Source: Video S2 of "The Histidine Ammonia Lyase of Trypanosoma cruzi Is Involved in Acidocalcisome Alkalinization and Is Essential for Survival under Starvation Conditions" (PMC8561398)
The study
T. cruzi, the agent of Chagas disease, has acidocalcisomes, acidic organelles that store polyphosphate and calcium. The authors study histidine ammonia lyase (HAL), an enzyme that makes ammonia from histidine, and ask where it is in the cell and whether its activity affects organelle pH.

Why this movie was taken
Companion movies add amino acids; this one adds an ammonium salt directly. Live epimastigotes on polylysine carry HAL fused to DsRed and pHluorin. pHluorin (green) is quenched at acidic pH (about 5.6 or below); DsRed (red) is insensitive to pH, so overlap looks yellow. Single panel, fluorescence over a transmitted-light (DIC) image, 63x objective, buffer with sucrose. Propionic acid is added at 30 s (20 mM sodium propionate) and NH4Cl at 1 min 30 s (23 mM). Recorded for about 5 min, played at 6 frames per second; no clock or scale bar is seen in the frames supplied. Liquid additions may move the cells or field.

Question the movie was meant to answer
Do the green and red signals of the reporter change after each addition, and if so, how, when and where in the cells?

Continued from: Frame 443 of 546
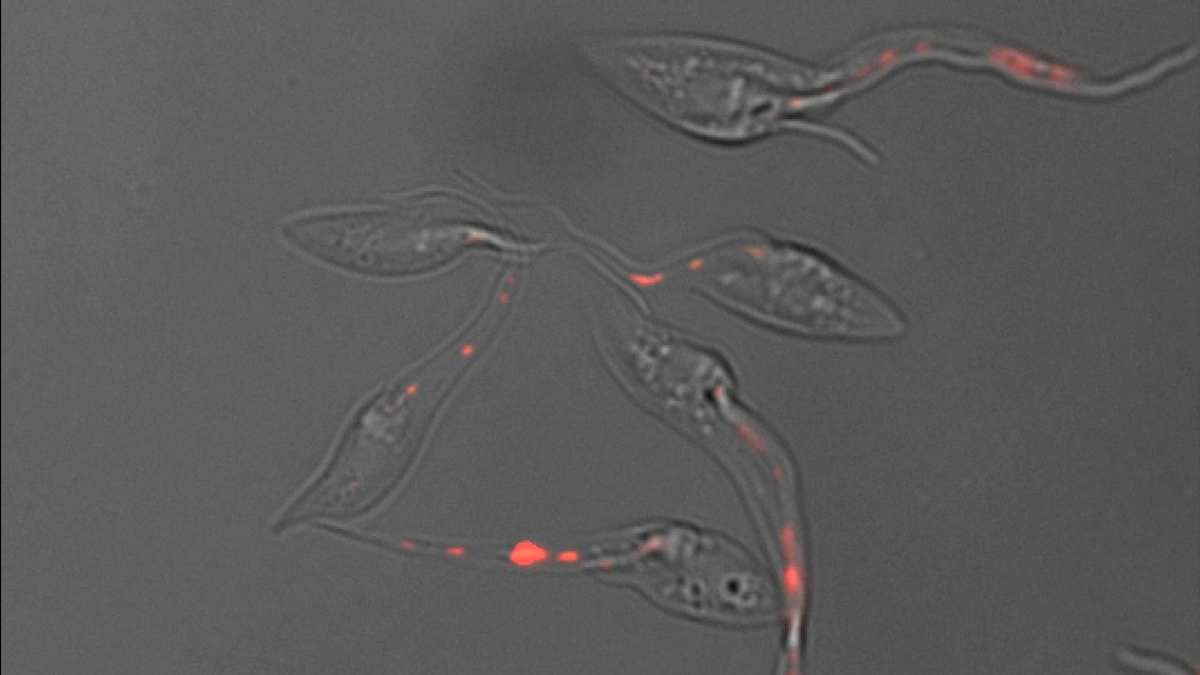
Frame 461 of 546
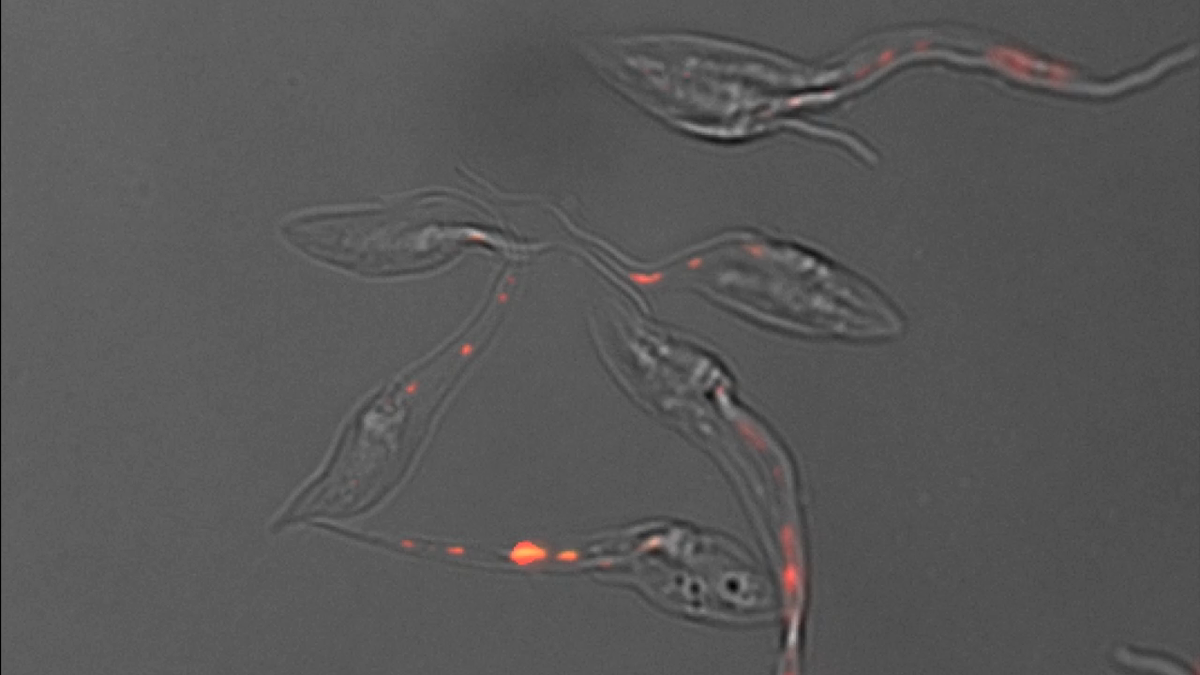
Most labelled organelles stay acid, which makes propionate the better explanation than an acquisition dropout: pHluorin is still almost absent two sharp images later while DsRed stays sharp. Only the lowest cell begins to recover. After each of two brief blurs, pHluorin in its large body and the smaller one beside it rises a step, to about a third of the resting level, with little change in DsRed. The graded return probably reflects proton pumping, buffering or metabolism of propionate restoring lumenal pH; the companion movie shows a similar partial return in propionate before anything else is added. Early NH3 entry is possible, but nothing in the frames marks its addition, and the two blurs may simply be refocusing.

Organelles in the right-hand, central and uppermost cells show no measurable return. They may be more acidic or less able to restore pH, or carry too little reporter for a small rise to show.

The lowest cell's flagellar base, which changed shape from image to image before, now keeps almost the same posture across the sharp images. Acid entering the cytosol may have slowed the beat, although the time between these images is unknown.

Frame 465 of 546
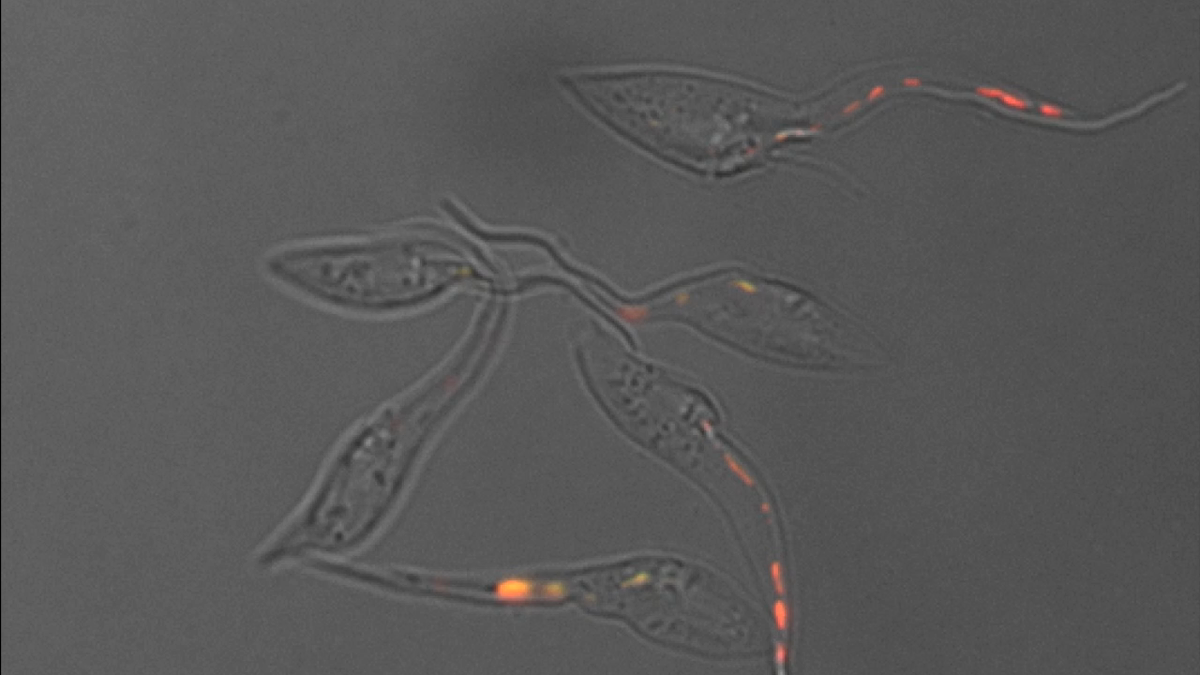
The labelled organelles begin to lose acid across the group. After no change for most of the interval, pHluorin returns in the last image to about a tenth to a fifth of its resting level in bodies of the right-hand, left-hand upper, central and uppermost cells, and to over half in the lowest cell's large body, where the return began. The far bodies of the central and uppermost cells still look DsRed-dominated, but relative to their own low resting pHluorin they recover about as much as the others, so they are not clearly unresponsive.

The spread of a slow, partial return fits parasites pumping, buffering or metabolizing their way out of the propionate load, as happens in the companion movie before the second addition. NH3 entry cannot be excluded. The whole group shifts sideways and changes focus in the same step, so stage movement or added liquid may contribute to how the signals look; persistence will tell.

The right-hand cell's flagellar body and the left-hand lower cell's bodies are too blurred to judge. The lowest cell's dark inclusions vanish with refocusing, so vacuole discharge cannot be inferred.

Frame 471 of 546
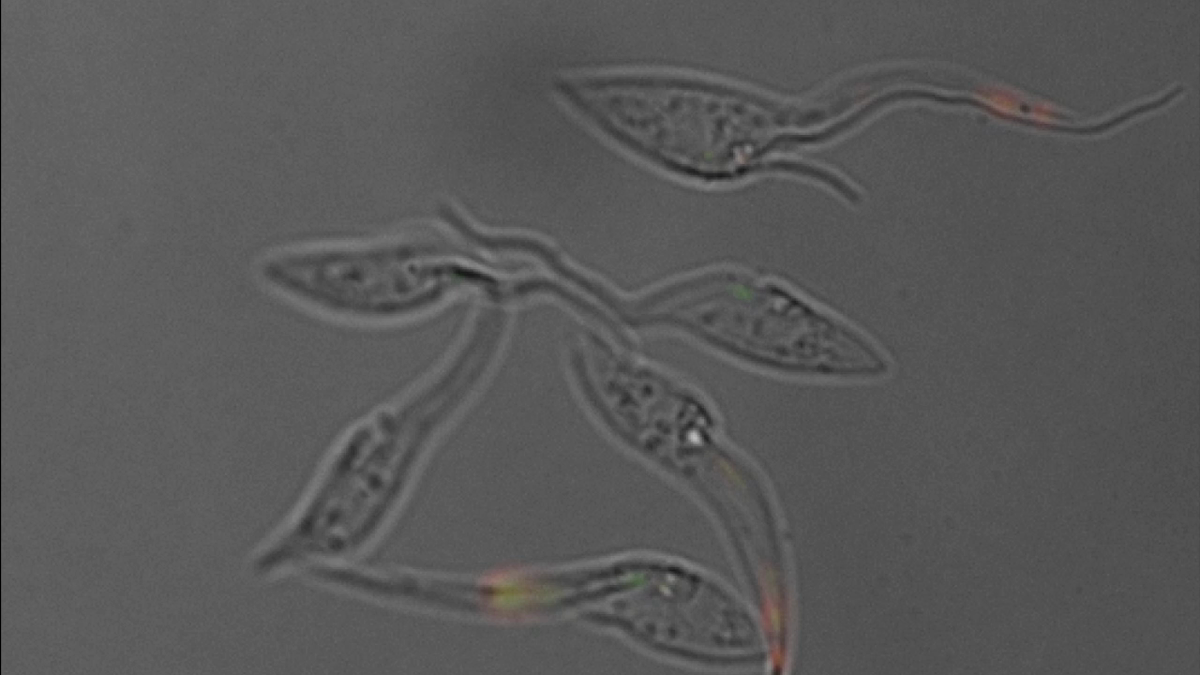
The labelled organelles cannot be read for pH at the end of this interval, because all the parasites go out of focus. Until then they keep the partial pHluorin regained at the last step. In the final image pHluorin falls in nearly every body, and DsRed falls even more in several, so the balance only appears to tip toward pHluorin in the right-hand and lowest cells' body spots and near the central cell's flagellar base. A real loss of acid would brighten pHluorin and leave DsRed alone; here both dim, which points to focus, with the two channels blurring unequally.

The lowest cell's large body shows this best: a pHluorin-rich core sits inside a wider DsRed halo, as expected if DsRed is farther from focus than pHluorin.

The disturbance could accompany handling or refocusing, but nothing in the frames marks an addition. Bodies far along the central and uppermost cells' flagellar ends remain DsRed-dominated. Once the organelles are sharp again, their balance should tell whether recovery has continued.

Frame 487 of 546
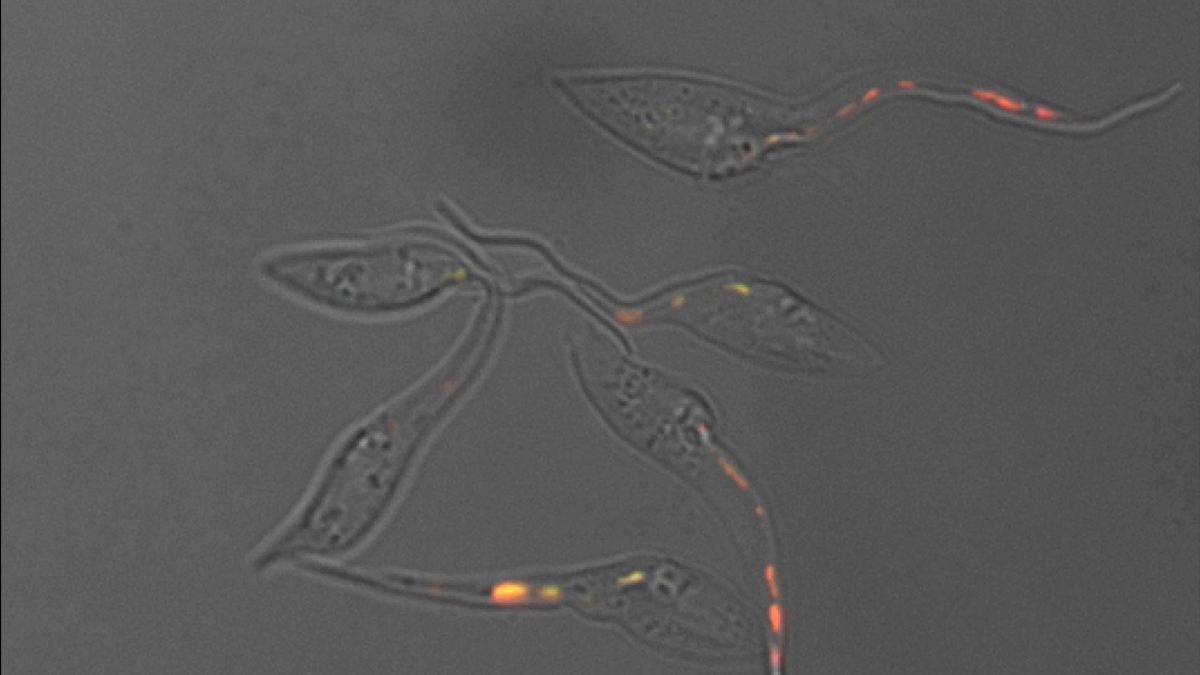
The labelled organelles, sharp again after a long blur, have regained a little more pHluorin than in the last sharp image: about a fifth of the resting level in most bodies of the right-hand, left-hand upper, central and uppermost cells, and about 60 to 70% in the lowest cell's two main bodies. Recovery from the acid load therefore continued while the cells were out of focus. Pumps restoring pH after propionate would do this; early NH3 entry remains possible, but the slow, partial course resembles the companion movie's recovery in propionate alone.

The apparent tip toward pHluorin in the blurred image did not hold. While the outlines were still blurred, pHluorin faded and the lowest cell's core-and-halo merged into one DsRed-rich patch, so that pattern was optical.

Most bodies recover to a similar fraction of their own starting pHluorin, so the DsRed-rich look of the right-hand cell's flagellar body and the uppermost cell's far bodies largely reflects how they started. The lowest cell stands out as recovering more, perhaps through greater pumping or buffering, although its large body is partly saturated.

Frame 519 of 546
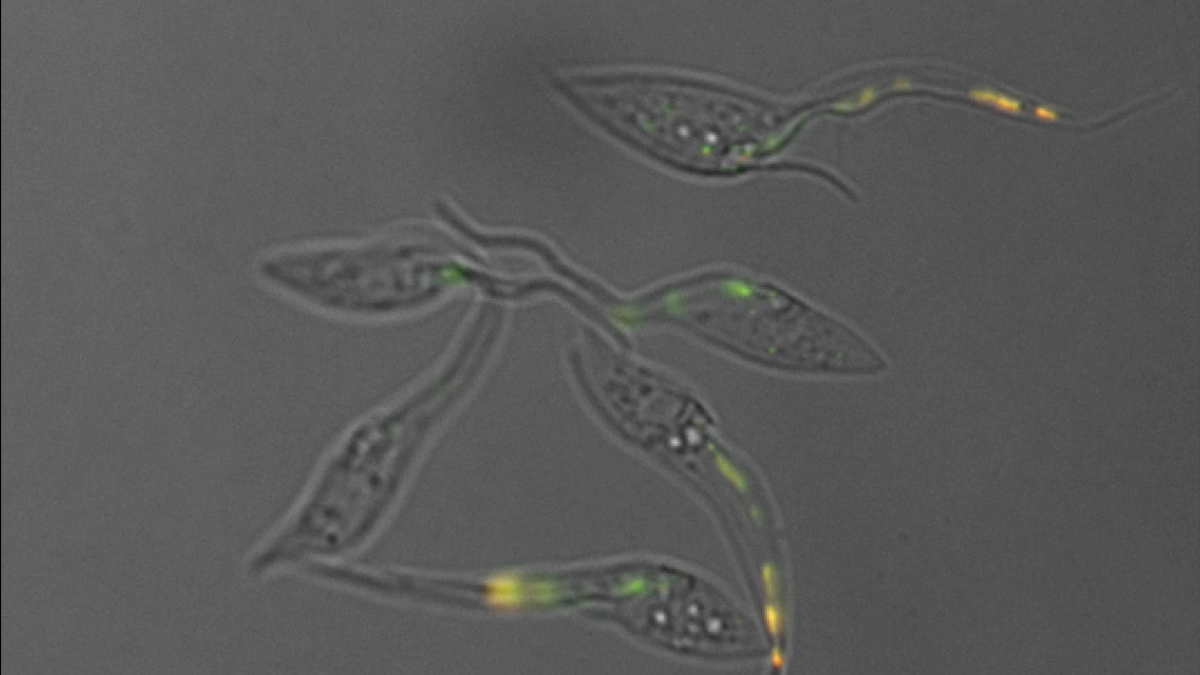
The labelled organelles now lose acid across nearly the whole group, in the clearest alkaline shift so far. Their pH balance stays mixed or DsRed-dominated through most of the interval, surviving a brief blur. Then pHluorin rises abruptly in every well-labelled parasite. Most telling, the bodies far along the uppermost and central cells' flagellar ends, DsRed-dominated until now, turn mixed while staying fairly sharp. This fits NH3 diffusing into even the most acidic or best-buffered stores and binding protons faster than pumps replace them, lifting pHluorin out of quenching.

Focus shifts in the same step, so the near-loss of DsRed in the right-hand cell's spots, and the smearing in the lowest cell, are partly optical; persistence after refocusing will decide.

If this is the ammonium response, the earlier partial rise was more likely recovery from propionate, and the bodies that resisted it were not incapable of responding. The outermost tip bodies still keep the most DsRed, so a gradient remains.

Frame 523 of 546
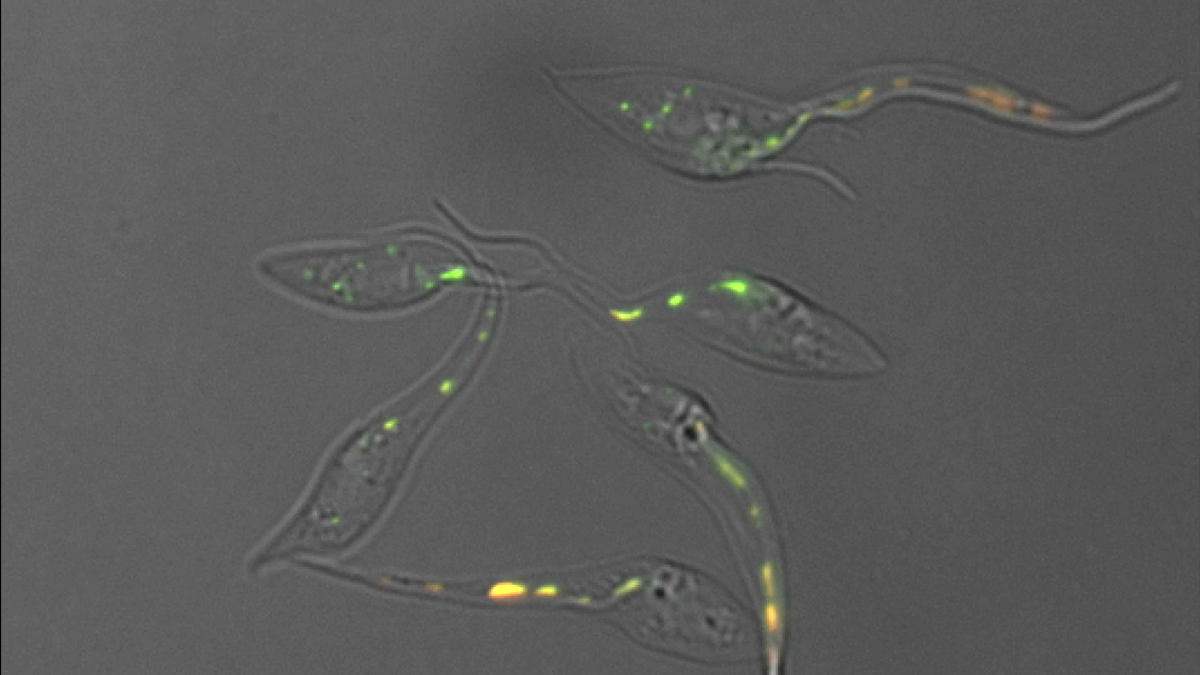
The labelled organelles stay less acidic after the parasites come back into focus, so the group-wide alkaline shift is real and not just optical. pHluorin now exceeds its resting level in almost every well-labelled body, by about 1.5 to 2 times in the right-hand, left-hand and central cells and even more in the uppermost cell's small body spots. Because pHluorin itself is brighter, the overshoot does not come only from lost DsRed. NH3 entering and binding protons would carry lumenal pH past its starting point in this way, whereas recovery from propionate alone should stop near rest. The companion movie reaches a similar overshoot when histidine, from which HAL makes ammonia, is added after propionate.

DsRed has also partly returned, roughly in step with pHluorin in the most pHluorin-rich bodies, probably through refocusing and some leak of pHluorin into its channel.

A gradient persists: the small bodies farthest along the lowest and uppermost cells' flagellar ends keep the most DsRed, probably more acidic or better buffered. The uppermost cell's far bodies look redder than one image earlier, but they have blurred, so re-acidification cannot be inferred. Dark inclusions appear with refocusing and say nothing firm about vacuoles.

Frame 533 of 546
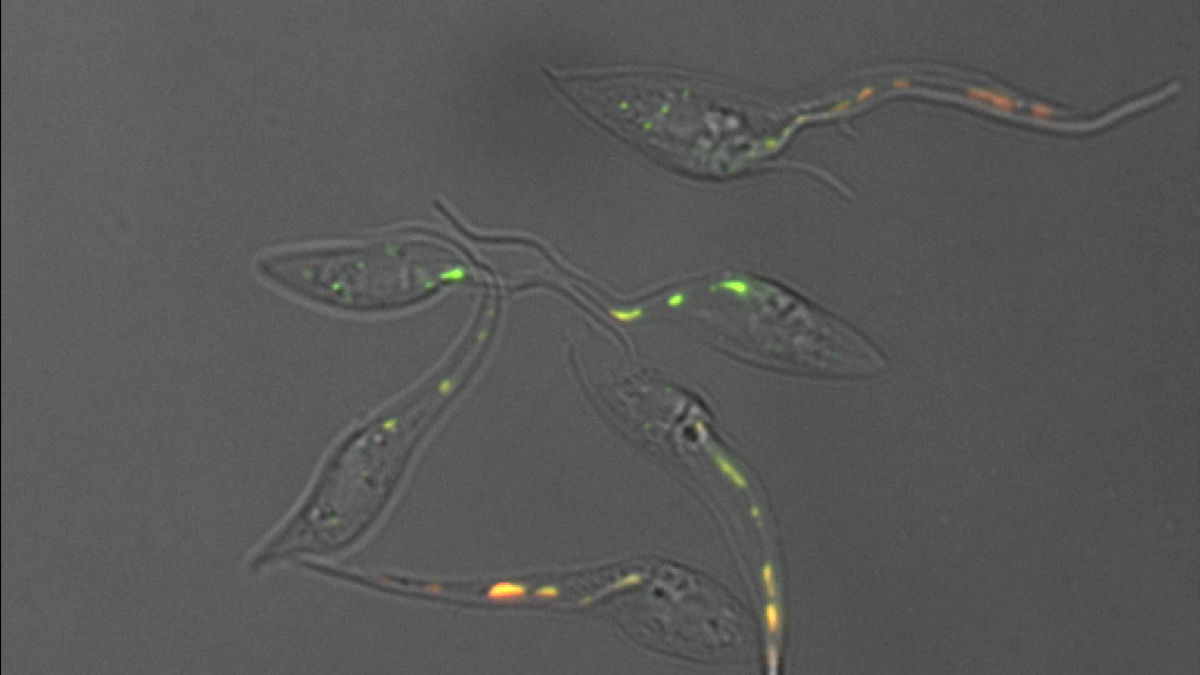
The labelled organelles in the right-hand, left-hand upper and central cells hold most of their new, less acidic state: pHluorin slips by only about a seventh and remains above its resting level, so NH3 entry, pumping and buffering are probably near balance there.

The uppermost and lowest cells do not hold it as well. Over two successive steps pHluorin falls by nearly half along the uppermost cell's flagellar end and by about a third or more in the lowest cell's main bodies, ending below rest, while DsRed loses only about a tenth or less in most of them. A fall in pHluorin with DsRed nearly kept is what partial re-acidification would give, for instance if proton pumps begin to offset the base. Small focus changes accompany the steps, but the uppermost cell's far bodies sharpen as their pHluorin falls, so blur alone does not explain it; unequal focus of the two channels still could.

The uppermost cell's far bodies are again DsRed-dominated, as before any addition. Their mixed signal was therefore transient or partly optical, and these stores are probably the most acidic or best buffered.

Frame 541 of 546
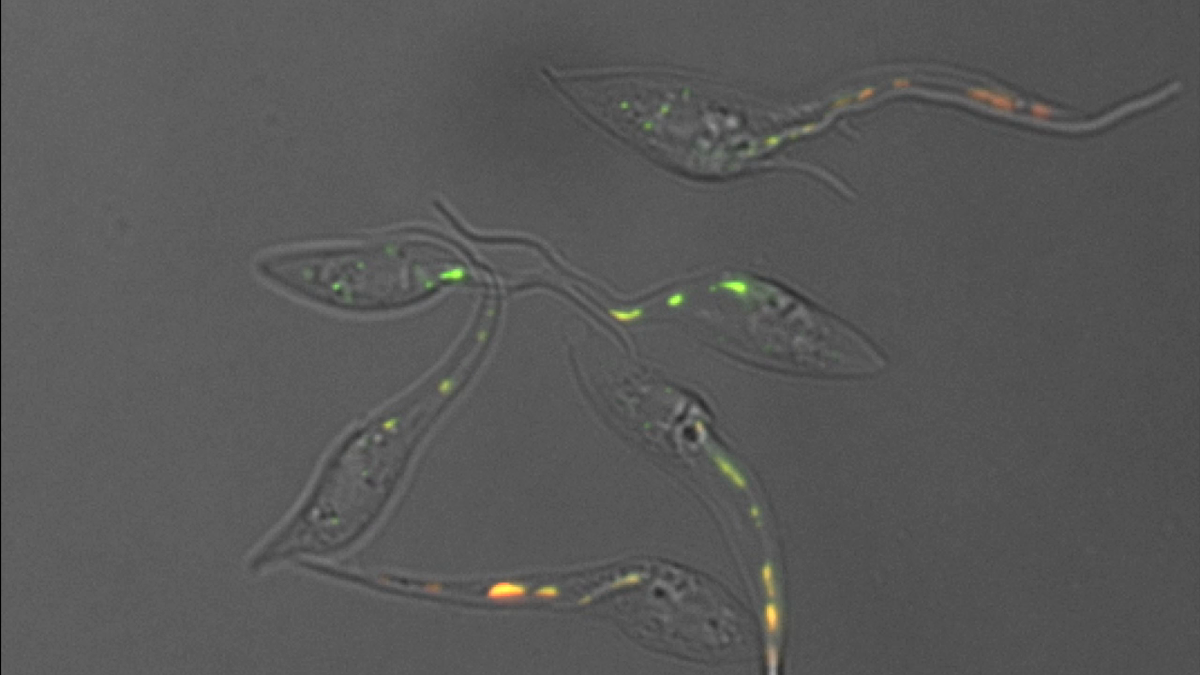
The labelled organelles change little now: pHluorin slips by only a few percent in most bodies and by about a tenth or slightly more along the uppermost cell's flagellar end. The faster fall of the previous interval has therefore slowed, and NH3 entry, lumenal buffering and proton pumping are probably near a new balance while the ammonium salt remains in the medium. Bodies in the right-hand and left-hand upper cells stay strongly pHluorin-rich and those along the central cell's flagellar end stay mixed, all still above their resting pHluorin, whereas the lowest cell's main bodies and the uppermost cell's far bodies sit below theirs. So short a stretch cannot exclude slow further recovery.

The gradient also holds: the uppermost cell's far bodies remain DsRed-dominated while its body spots favour pHluorin. These stores are probably more acidic or better buffered by polyphosphate, but uneven reporter maturation could contribute.

Most reporter signal remains in discrete bodies. A faint pHluorin haze lies around the uppermost cell's flagellar base, as a weaker one did before the additions, so it is more likely out-of-focus stores than leakage. The parasites keep their shape, and the alkaline shift probably reflects altered lumenal pH rather than organelle rupture.

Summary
The HAL fusion sits in discrete organelles, probably acidocalcisomes. Their lumenal pH reflects proton pumping, leak and buffering, and the pHluorin-to-DsRed ratio reports its relative changes.

Until frame 434 pHluorin is level and the cells are probably at rest. DsRed meanwhile fades by nearly 40%, most likely by bleaching, so the ratio drifts toward pHluorin without loss of acid. Between frames 435 and 443 pHluorin collapses to a few percent or less across the group while total DsRed persists, as expected if propionic acid enters and releases protons. From frames 453 to 513 pHluorin returns slowly and partly, to about a fifth of rest in most bodies and over half in the lowest cell, probably as the parasites recover. At frame 519 it jumps, and by frame 522 it exceeds its resting level in nearly every body, as expected if NH3 binds lumenal protons. By frame 541 it stays above rest in the right-hand, left-hand upper and central cells but has fallen below it in the lowest cell's main bodies and along the uppermost cell's flagellar end.

Playback is not proportional to time: 51 images precede the first disturbance, about twenty follow, and holds become uneven. Only frame order is reliable.

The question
Yes, after both additions, if the protocol's order is accepted. pHluorin falls (frame 443), partly recovers (487), then rises sharply (519 to 522), within the same organelles in every parasite. Total DsRed does not fall with acid, though it dips and returns in the most pHluorin-rich bodies, probably through signal leaking between channels and focus. The far bodies of the uppermost and lowest cells stay DsRed-rich, as at rest.

Neither addition is visibly marked, and there is no mock addition or pH calibration. The authors' companion movies support the assignment: propionate quenches pHluorin within about two images, pHluorin then recovers partly in propionate alone, and histidine produces a sudden overshoot. Focus shifts accompany the jumps here but cannot explain sharp bodies that lose or gain pHluorin alone.

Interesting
The final pHluorin is 1.3 to 1.8 times its resting level in most bodies of the right-hand, left-hand upper and central cells (frames 426, 541). Bleached DsRed cannot explain a brighter pHluorin, so NH3 probably pushes pH beyond rest; I am fairly confident. The uppermost and lowest cells lose part of the gain, perhaps by re-acidifying, but unequal focus is not excluded. Ammonium washout and pH clamping with nigericin would test both.

The parasites survive ammonium here, whereas in the companion movie that adds NH4Cl first, most labelled cells burst soon after pHluorin rises. An acid load beforehand may protect them, but the cells and conditions differ. Varying the order of additions on one batch would test it.

Before any pH response, dark inclusions near the flagellar base grow, empty and begin to regrow, out of step, in the lowest cell (emptying at frames 154 to 188) and the right-hand cell (265 to 324), while the central cell's stays large. This is probably contractile-vacuole cycling; confidence is moderate, and its period is unknown. A vacuole marker and changed osmolarity would test it.

The lowest cell's flagellar base changes posture from image to image before acidification and hardly moves afterwards. Cytosolic acid may stop the beat, but image spacing is uncertain. A cytosolic pH probe with timed recording would tell.

